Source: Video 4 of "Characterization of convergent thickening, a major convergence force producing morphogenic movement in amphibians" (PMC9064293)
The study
The authors culture pieces of Xenopus laevis gastrulae to ask which tissue movements the ring of tissue around the blastopore (the marginal zone) can make by itself, and how these relate to blastopore closure.

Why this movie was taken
It shows a 'giant' sandwich explant from normal, untreated embryos. The whole marginal zone was cut open along the dorsal midline, so ventral tissue is at the centre and dorsal tissue at both ends; two such pieces were pressed together inner face to inner face. It serves as a control for healing artifacts at the cut ends of explants opened ventrally. Only a few bottle cells are included. The explant contains the involuting marginal zone (IMZ, vegetal, generally paler) and the non-involuting marginal zone (NIMZ, animal). The printed label reads 'A up', presumably animal side up; its word 'naked' is not explained. Single view, no fluorescent marker; light and dark partly reflect natural pigment. 3 min per frame at 180 frames, from Stage 9+ (1.5 h before gastrulation onset) to early neurulation (7.45 h after); the file holds about two copies of each frame. Scale bar 500 µm.

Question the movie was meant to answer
How does the shape of the isolated marginal zone change over time, and do its regions behave alike or differently?

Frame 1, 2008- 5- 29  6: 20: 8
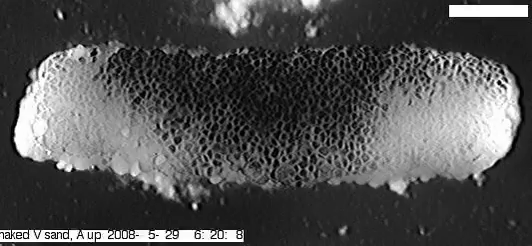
This explant is the embryo's marginal zone, a ring that normally encircles the yolky vegetal cells, laid open as a strip. Its long axis is the embryo's mediolateral direction, so shortening here stands in for shrinking of the ring's circumference. In the intact gastrula, the IMZ rolls inward over the blastopore lip as the ring narrows, while the NIMZ spreads toward the blastopore outside it. Other work describes two ways the tissue can narrow: convergent thickening, in which it grows deeper, and convergent extension, in which cells intercalate mediolaterally and the tissue lengthens along the animal-vegetal axis. With inner faces pressed together and the vegetal mass mostly removed, the strip cannot involute normally, so any narrowing reflects forces it makes itself.

Now, about 1.5 h before gastrulation onset, the strip is still unconverged: roughly 3.2 mm long and 0.8 mm high, with no protruding extension. Heavily pigmented ventral epithelium fills the centre and paler dorsal IMZ lies toward both ends, with darker NIMZ cells along the animal edge, clearest at one end. Rounded pale cells on the vegetal margin are probably yolky endoderm. No continuous dark line of constricted bottle cells is evident. The rounded dorsal ends suggest healing has begun.

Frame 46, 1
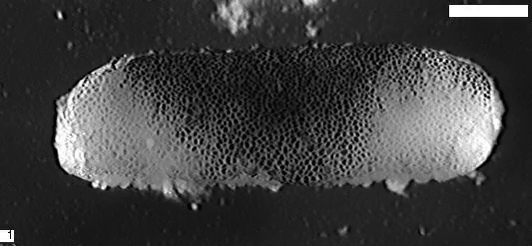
The marginal zone is already shortening mediolaterally before gastrulation begins: the strip goes from about 3.2 to 2.85 mm, while its central animal-vegetal height stays near 0.9 mm. By the frame interval, about 20 min remain before onset. Shortening without animal-vegetal lengthening argues against convergent extension so far. It fits early convergent thickening, with tissue probably deepening along the unseen axis, although surface tension or elastic recoil after cutting, known from other giant explants (PMC5896886), could also contribute.

The strip shortens fastest in roughly the first 25 min, then more slowly but steadily. The early phase probably includes healing, as the dorsal cut ends become rounder and smoother and one retracts more than the other. Healing at the ends cannot explain most of it, because the pigmented ventral surface, farthest from the cuts, narrows by about 11%, as much as the strip as a whole. The vegetal (IMZ) side narrows somewhat more than the animal edge, about 12% against 8%.

The epithelial cells become visibly smaller and more closely packed, probably mainly through continuing divisions, plus some apical narrowing. Some rounded pale cells on the vegetal margin flatten into a smoother edge. No bottle-cell line or local extension has appeared.

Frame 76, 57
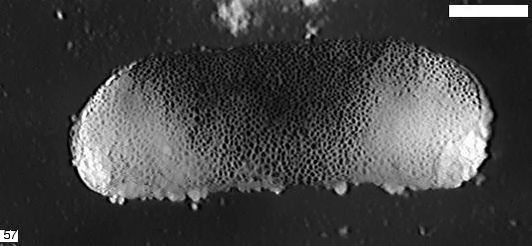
The marginal zone keeps converging as it crosses the expected onset of gastrulation: the strip shortens steadily over about 45 min (by frame interval), from about 2.85 to 2.7 mm. Its central animal-vegetal height increases only slightly, to about 0.9 mm, so the tissue probably also deepens along the unseen axis, as in convergent thickening. The regions already behave differently: surface near the vegetal margin, over the IMZ, narrows by about 9%, but near the animal edge, over the NIMZ, by only about 2%.

Much of the shortening comes from the pigmented ventral and neighbouring lateral tissue. A pale surface spot in one dorsal sector moves inward about as far as the nearby cut end, so the tissue between them hardly shortens, although surface rolling into view could hide some contraction; the opposite dorsal sector does narrow. Ventral narrowing far from the cuts weakens cut-end healing as the main cause.

Both dorsal ends shift vegetally, one more clearly, as stronger convergence of the vegetal side would begin to curl the strip. Large pale, probably endodermal cells there form smoother patches. Fine dark creases appear beside one patch; these could be early apical constriction or healing folds. No dorsal extension is visible, so convergent extension has not evidently begun.

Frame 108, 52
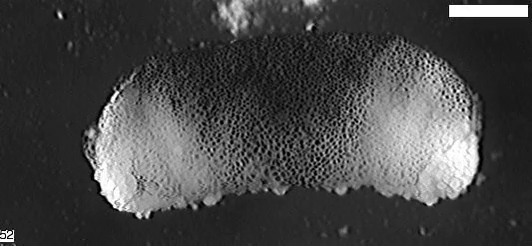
The marginal zone keeps converging and its regions diverge further. Over about 48 min (by frame interval), the strip shortens gradually from about 2.7 to 2.5 mm. Surface over the vegetal IMZ narrows by about 10%, whereas the NIMZ near the animal edge no longer shortens overall. In the pigmented ventral region, total animal-vegetal height rises only about 4%, less than it narrows, so convergent thickening remains the better explanation there. The lengthening that does occur is concentrated toward the vegetal margin, where the surface stretches by nearly a tenth.

Both dorsal sectors bend vegetally and gain roughly 10% in height, leaving the vegetal margin concave. A converging IMZ beside a NIMZ that does not converge would curl the strip this way. Early dorsal convergent extension could contribute, but no narrow protrusion has formed.

Beside the pale endodermal patch at one end, the fine creases gather into a compact, dark, star-shaped cluster that persists. This favours apical constriction by the few included bottle cells, which probably draw neighbouring apices inward, although a healing pucker remains possible. Strip-wide shortening cannot depend on this cluster alone, since it began earlier and the other end shows no comparable one.

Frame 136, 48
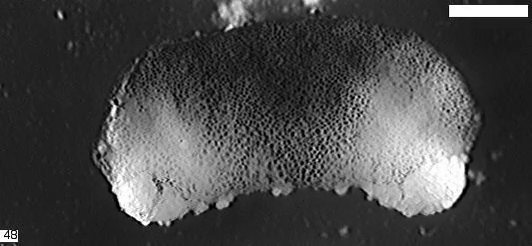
The vegetal and animal sides of the marginal zone now move in opposite senses. Over roughly 42 min (by frame interval), the surface over the vegetal IMZ narrows by about 9%, and the span across the dorsal IMZ ends falls from about 2.45 to 2.25 mm, while the NIMZ near the animal edge lengthens mediolaterally by about 7%. The widest part of the explant, now nearer the NIMZ, barely changes. This strengthens the idea that a converging IMZ curls the strip: both dorsal ends swing vegetally and inward, deepening the concavity, while the animal edge bows outward and is probably stretched, or spreads actively.

Central height rises about 10%. Most of the ventral surface shifts animalward together while the vegetal margin stays put, so much of the lengthening falls in the surface next to that margin, by about 13%. That local ventral lengthening could be stretching or convergent extension; the curling favours stretching. Neither dorsal end has formed a narrow protrusion.

The star-shaped cluster lengthens along the border of its endodermal patch, and a weaker row of small, dark apices condenses beside the patch at the opposite end. Matching sites favour bottle-cell apical constriction over healing puckers, and revise my view that only one end shows it. These cells probably help bend the surface locally, but convergence extends well beyond them.

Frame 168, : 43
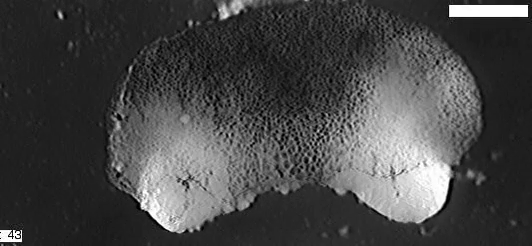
The vegetal IMZ keeps converging steadily, and its boundary with the NIMZ becomes sharper. Over about 48 min (by frame interval), the two bottle-cell clusters draw from about 1.5 to 1.3 mm apart. The IMZ surface narrows by about 8%, while the NIMZ near the animal edge again lengthens mediolaterally by about 7%. The ends contribute unequally: the star-shaped cluster travels inward about three times as far as the opposite one. The tissue outside the star scarcely narrows, whereas outside the other cluster the visible surface shortens, partly perhaps by rolling out of view.

The ventral surface near the vegetal margin lengthens animal-vegetally by roughly 17% while it narrows, and its apices look larger and drawn out toward the margin. The swinging dorsal lobes probably squeeze and pull it.

Both endoderm-capped dorsal lobes project about 60 µm farther beyond the central vegetal margin, and a shoulder separates each from the flaring NIMZ. By comparable stages, dorsal convergent extension has usually begun in other explants. It may contribute here, but the lobes are still blunt, and bending could produce the same shape.

At the end where bottle cells were weaker, dark apices now form a nearly continuous seam along the endodermal border, with neighbouring cells drawn toward it. This strengthens the case for apical constriction, which probably helps crease the surface there.

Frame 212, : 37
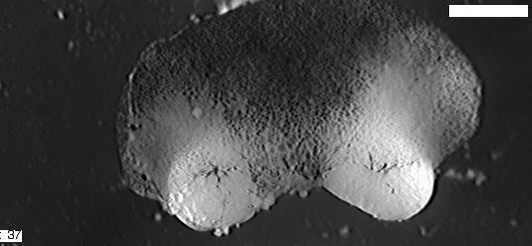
The IMZ keeps converging at a broadly steady rate, most strongly across the ventral vegetal margin. Over about 65 min (by frame interval), the bottle-cell clusters draw from about 1.3 to 1.05 mm apart, while the widest NIMZ span again loses only about 3%. The two ends contribute very unequally: the star-bearing lobe's cluster travels inward about 170 µm, the opposite one only about 40 µm, while the ventral tissue between them hardly shifts. The pigmented ventral tissue between the pale lobes narrows by roughly a third at the margin. Its surface lengthens animal-vegetally by about a fifth and its cells look drawn out toward the margin, as expected if they are squeezed and pulled between the lobes.

Neither lobe advances vegetally, so dorsal convergent extension remains unproven. The lobes mainly swing inward and round up, as further curling and probably thickening would produce. Where the surface spot tracks movement, the cluster travels inward somewhat more than twice as far as either the spot or the cut end. The outer dorsal tissue beside the lobe therefore widens instead of converging, probably stretched by the lobe pulling away, with a step sharpening between them.

The compact bottle-cell star spreads into a longer seam with radiating creases, suggesting continued tension at the endodermal border.

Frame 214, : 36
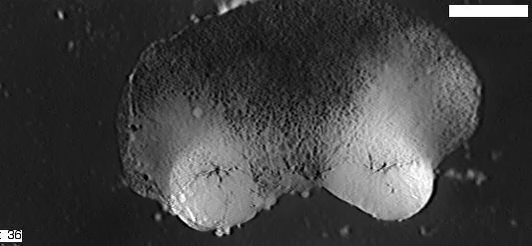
The IMZ keeps converging over what the frame interval gives as a single 3-minute step; the truncated clock appears to show only seconds and cannot give elapsed time. The less creased lobe, the one carrying the bottle-cell star, swings about 10 µm further toward the ventral midline. The opposite lobe and its creased seam move inward only about 3 µm, and so do the surface spot and the cut end beside the star-bearing lobe. The ventral tissue between the lobes moves still less, so this is not the whole explant drifting.

This small step continues the earlier pattern, in which the vegetal IMZ pulls inward faster than the outer dorsal tissue and widens it. It is too small to interpret alone, but it matches the imbalance between the two lobes seen before, so that difference is probably real. The reason is not visible; unequal amounts of dorsal tissue or unequal attachment to the dish are possible.

Both bottle-cell seams keep their length and their radiating creases, suggesting that the apices stay constricted without recruiting obvious new neighbours. Neither lobe lengthens vegetally, so there is still no clear dorsal convergent extension.

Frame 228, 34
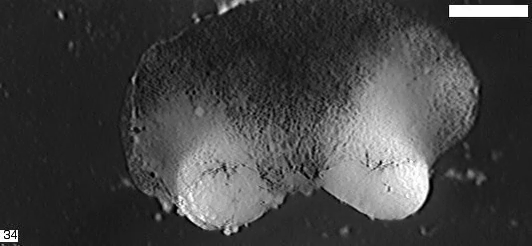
The IMZ keeps converging without slowing: over about 20 min (by frame interval), the bottle-cell clusters draw from roughly 1.03 to 0.96 mm apart, close to the earlier rate. The two ends still contribute unequally: the star-bearing lobe moves inward nearly twice as far as the opposite one, about 50 against 30 µm over this and the preceding step. The ventral pigmented gap narrows further, mainly as the star-bearing lobe closes on it, and its cells remain drawn out toward the vegetal margin.

The outer dorsal tissue beside that lobe is still widening. Its cut end now moves inward faster than the surface spot, but only about half as far as the lobe edge, so the tissue is being towed along while it continues to stretch.

The bottle-cell seams stay dark and creased along both endodermal borders, so the apices probably remain constricted. Neither lobe tip advances, so convergence still lacks clear dorsal extension; thickening and curling remain the better explanation.

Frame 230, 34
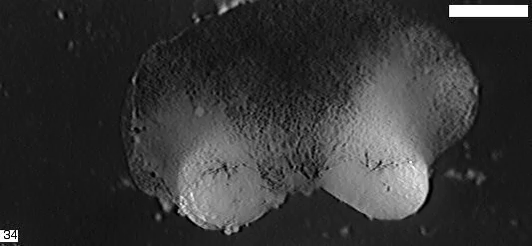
The marginal zone does not visibly change shape over this single 3-minute step. The pigmented ventral gap keeps its width and neither dorsal lobe extends vegetally. Convergence has not paused, however: the two lobes creep toward each other by only about 3–4 µm each while fixed debris stays still, slightly below the recent average, which such a short step cannot distinguish from a steady rate.

The whole field, including the background, dims by about a fifth. The lobes look darker, most clearly along the outer side of the more creased lobe, but their outlines and dark apices stay in place, so lighting explains this rather than any change in the cells. The radiating creases of that seam persist, consistent with apices that remain constricted.

On the other lobe, the arc beside the bottle-cell star looks fainter and more broken without any matching movement. Its apparent continuity partly depends on contrast, so it is a poor guide to where tension runs.

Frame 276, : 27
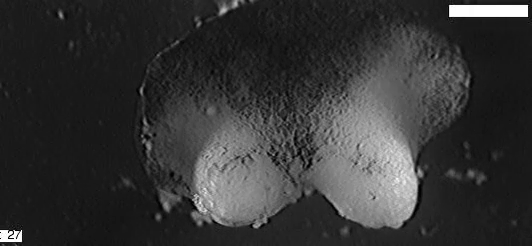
The ventral IMZ keeps converging, and the explant's widest span narrows noticeably too. Over about 68 min (by frame interval), the bottle-cell clusters draw from about 0.95 to 0.8 mm apart, more slowly than before, and the pigmented ventral strip between the lobes shrinks to less than half its width at the margin. The widest span loses about 6% as both flanks move in, rather more at the cut end beside the star-bearing lobe. The NIMZ surface nearest the animal edge still hardly shortens, so narrowing remains graded from vegetal to animal. The tissue outside the star-bearing lobe widens a little more at first. Then the lobe's outer edge nearly stops while the cut end continues inward, so stretching by the lobe ends.

The more creased lobe begins to lengthen: late in the interval its tip advances about 50 µm and tapers, while a small endodermal pit separates from the nearly stationary seam. Points across its surface spread animal-vegetally by about 13% with little widthwise change. This is the first clear vegetal advance that could reflect dorsal convergent extension, though tilting of the lobe or spreading of its endoderm would also fit. The opposite tip does not advance.

The sharp creases of the advancing lobe loosen into a broader patch of small dark apices. These bottle cells are probably relaxing, as bottle cells respread in later gastrulae, although changing lighting may soften the creases.

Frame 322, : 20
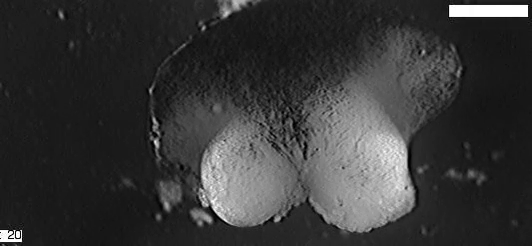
The IMZ has converged until the endoderm-capped lobes almost meet, pinching the ventral pigmented tissue at its vegetal margin into a narrow cleft. Over about 68 min (by frame interval), the explant's widest span loses another 5%, to roughly 2.0 mm, with both NIMZ flanks moving in. The NIMZ surface now narrows by about 7%, for the first time as strongly as the IMZ above the lobes. Beside the star-bearing lobe the cut end closes on a nearly stationary lobe edge, so the lobe is no longer pulling it. The remaining ventral cells are drawn into streaks converging on the cleft; some surface may also be folding out of view.

The more creased lobe does not sustain its narrow vegetal advance. Its tip gains only about 20 µm, broadens and swings ventrally, while the endodermal pit travels steadily inward by about 200 µm, several times farther than the bottle-cell patch. The lobe is probably rotating or spreading its endoderm, with new tissue bulging at its outer corner. Its surface nevertheless lengthens animal-vegetally by nearly a fifth while narrowing about 5%, because its base and the neighbouring NIMZ flank shift animalward. Some convergent extension therefore remains possible, although rolling of a curved surface could give a similar pattern.

Dark apices disperse and fade on both lobes, so bottle-cell relaxation now looks likelier than a lighting effect, and convergence continues without strong visible constriction.

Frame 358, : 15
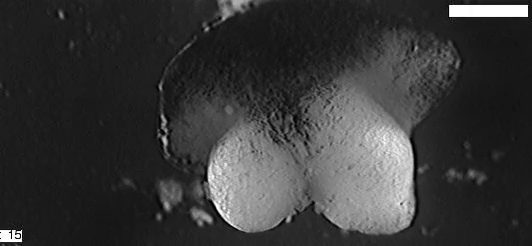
The marginal zone keeps narrowing into early neurulation: over about 50 min (by frame interval), its widest span loses another 3–4%, to roughly 1.9 mm. With the endoderm-capped lobes now meeting along their inner sides, narrowing becomes clearer farther from the vegetal margin, where the pigmented ventral wedge shrinks by about a fifth. Beside the star-bearing lobe, the surface spot moves inward about 80 µm, more than the cut end or the lobe's outer edge, so this dorsal sector is converging rather than being towed by the lobe. The star-bearing lobe itself turns by about 10° as it swings inward. The opposite NIMZ end hardly moves inward but shifts about 50 µm animalward, away from its lobe.

The larger lobe's surface circulates: a dark mark on its outer flank travels about 100 µm vegetally while central cells shift outward. The outer notch smooths away as that flank lengthens. Local rotation probably explains much of this, but with the NIMZ flank moving animalward and the lobe's flank vegetally, this dorsal sector gets longer overall, so modest dorsal extension may contribute. Both tips advance only 20–35 µm and stay blunt, so even at this late stage strong convergence yields little clear vegetal extension. Bottle-cell apices remain dispersed, so continued narrowing still does not depend on their constriction.

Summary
The isolated marginal zone narrows by its own forces. Times are estimated from the frame interval, relative to gastrulation onset. From −1.5 to −0.3 h the strip shortens from about 3.2 to 2.85 mm, fastest at first, when healing or recoil probably contributes, but the ventral surface narrows just as much (about 11%). Around onset the regions diverge: the vegetal IMZ surface goes on narrowing by roughly 7–12% in each 45–70 min interval, while the NIMZ near the animal edge stops shortening and, between about 1.2 and 2.7 h, lengthens mediolaterally by about 15%. This curls the strip: both dorsal ends swing vegetally and inward as endoderm-capped lobes, and the animal edge bows outward. By about 1.2 h the strip reaches 2.5 mm with little gain in central height, which suggests thickening along the unseen axis; later the ventral surface near the vegetal margin also lengthens. Bottle-cell apices appear to constrict beside the endoderm from about 1–2 h, form seams by about 2.7–3.8 h, then disperse after about 5 h. Between about 1.9 and 4.3 h the clusters draw steadily together, mostly by movement of the star-bearing lobe. From about 4.3 to 7.45 h the lobes meet, the ventral surface is pinched between them and the NIMZ finally narrows too, leaving the explant about 1.9 mm wide, some 40% less than at the start.

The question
This movie answers partly. The marginal zone converges from before gastrulation into neurulation, and its regions behave differently. The first frame and clock 52 show early shortening with little central heightening, which favours convergent thickening. Clocks 57 to 37 show the IMZ narrowing while the NIMZ first stalls and then widens; the clock 15 frame shows the outcome. The central animal edge leaves the field from about clock 43, so late height cannot be measured. The larger lobe's surface lengthens animal-vegetally after about 4.3 h, but rolling and rotation of a curved lobe may explain much of this, so I cannot separate out dorsal convergent extension. It is far weaker than in the dorsally centred giants of the same study, which extend a long, straight protrusion by comparable stages. Thickness and cell intercalation are not visible. Healing rounds the cut ends early, but it cannot readily explain hours of narrowing far from them; in other work, cut and healing animal cap sandwiches produced no convergence force (PMC5896886).

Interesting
1. Convergence outlasts visible bottle-cell constriction. The seams are sharp at clocks 37 and 34 and dispersed by clock 15. These cells probably shape the surface locally without driving convergence; a giant made without bottle cells in the same study also narrows strongly. I am fairly confident of the timing and moderately of the cause. Test: remove or laser-ablate them here and measure narrowing.

2. Ventral surface near the vegetal margin lengthens animal-vegetally by about 10–20% per interval from about 0.4 to 3.8 h, and its cells later become streaks converging on the cleft. They could be passively squeezed and pulled by the approaching lobes, or they could be actively elongating. I favour passive deformation, with moderate confidence. Test: cut the tissue locally and measure recoil, with membrane-labelled confocal imaging and sections for thickness.

3. The two dorsal ends differ. The star-bearing lobe travels inward two to four times as far as the other through mid-gastrulation, stretching the tissue outside it until about 5 h. The other lobe moves less but grows larger and lengthens, while its NIMZ flank shifts animalward. Unequal cutting could leave more dorsal midline tissue at one end; low confidence, from one explant. Test: compare replicates stained for notochord and somite markers, and track labelled cells from both faces.

